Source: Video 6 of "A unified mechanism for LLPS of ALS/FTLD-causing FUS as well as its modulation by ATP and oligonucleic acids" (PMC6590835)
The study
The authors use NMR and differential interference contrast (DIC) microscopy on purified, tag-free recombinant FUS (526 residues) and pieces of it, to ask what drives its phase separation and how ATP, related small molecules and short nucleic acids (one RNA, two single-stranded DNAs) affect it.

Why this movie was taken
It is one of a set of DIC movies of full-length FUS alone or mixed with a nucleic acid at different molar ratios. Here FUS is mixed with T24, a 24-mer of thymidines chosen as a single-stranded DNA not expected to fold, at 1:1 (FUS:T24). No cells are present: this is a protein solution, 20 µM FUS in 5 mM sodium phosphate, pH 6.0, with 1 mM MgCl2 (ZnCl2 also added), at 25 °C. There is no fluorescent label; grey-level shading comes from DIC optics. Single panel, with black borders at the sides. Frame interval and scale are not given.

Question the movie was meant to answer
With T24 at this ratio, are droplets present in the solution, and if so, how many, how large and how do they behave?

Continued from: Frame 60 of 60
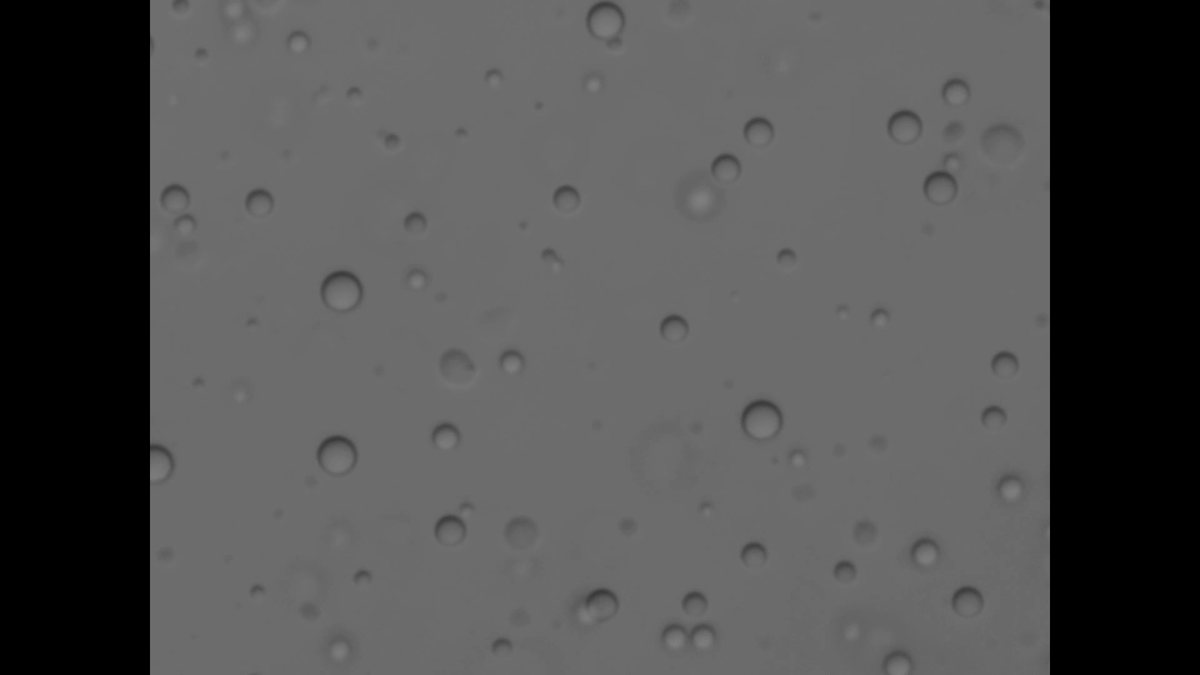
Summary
FUS demixes into protein-rich droplets because many weak contacts, known from other work to involve tyrosine and arginine [PMC5927716], hold its flexible chains together. T24, a flexible polyanion, probably bridges cationic sites on several FUS molecules, though DIC cannot show where it sits. Dozens of round droplets exist at frame 1, so their formation was not recorded. They then mainly diffuse: displacements average to no common drift, mean squared displacement grows in proportion to elapsed frames, and small droplets spread about three times faster than the largest. A dozen sharp or defocused ones stay fixed, probably on a chamber surface. A mid-sized droplet and its small neighbour form a keyhole at frame 15 and a single, slightly wider round outline by about frame 18, which lasts to frame 60: the best evidence of fusion and fluidity. Other close pairs overlap and part again, or stay distinct, without confirmed fusion; one two-lobed contact near the lower edge is unresolved at frame 60. No net growth or dissolution is detectable.

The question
Yes: at 1:1 FUS:T24 droplets are present throughout, so the presence question is answered clearly. About 90 are detectable in each of frames 1, 21, 41 and 60, in and out of focus; an exact count depends on focal depth. Their diameters span roughly fivefold from smallest to largest, but without a scale bar absolute sizes are unknown. Their behaviour is answered partly: they persist and wander by Brownian motion, and frames 15–18 show one probable fusion, but there is no frame interval for rates. Whether T24 promotes or weakens condensation is only suggested by comparison: sampled frames of the FUS-alone movie show about 23–31 mostly smaller droplets, and those of the 1:5 T24 movie about 20–55 specks, none wider than a third of the largest droplets here. That fits promotion at 1:1 and dissolution in excess, as reported for the FUS C-terminal domain with T24 [PMC11048592], but these are single fields whose scale and focus may differ.

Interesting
1. Similar neighbours in the lower cluster sit edge to edge from about frame 42 to 60, yet stay round. They may differ in depth, be separated by solution, or carry repelling T24-bearing surfaces. Persistence is certain, cause unknown. Test with confocal z-stacks, optical-tweezer fusion, zeta potential and varied salt.

2. Several droplets, blurred and sharp, stay fixed while others wander, and a broad, faint ring with a lighter centre near the middle of the field also holds its place. Condensate may adhere to the chamber and perhaps spread there, though the ring could equally be a far-defocused droplet. Immobility is clear; wetting is a guess. Test with side-view imaging on passivated and untreated glass.

3. Small droplets persist beside large ones without visible shrinkage. FUS exchange through solution may be slow, or interfacial tension low, so that ripening is negligible. I am moderately sure, given unknown duration. Test with timed, hours-long imaging and FRAP of sparsely labelled FUS and T24, which would also show whether T24 enters droplets.

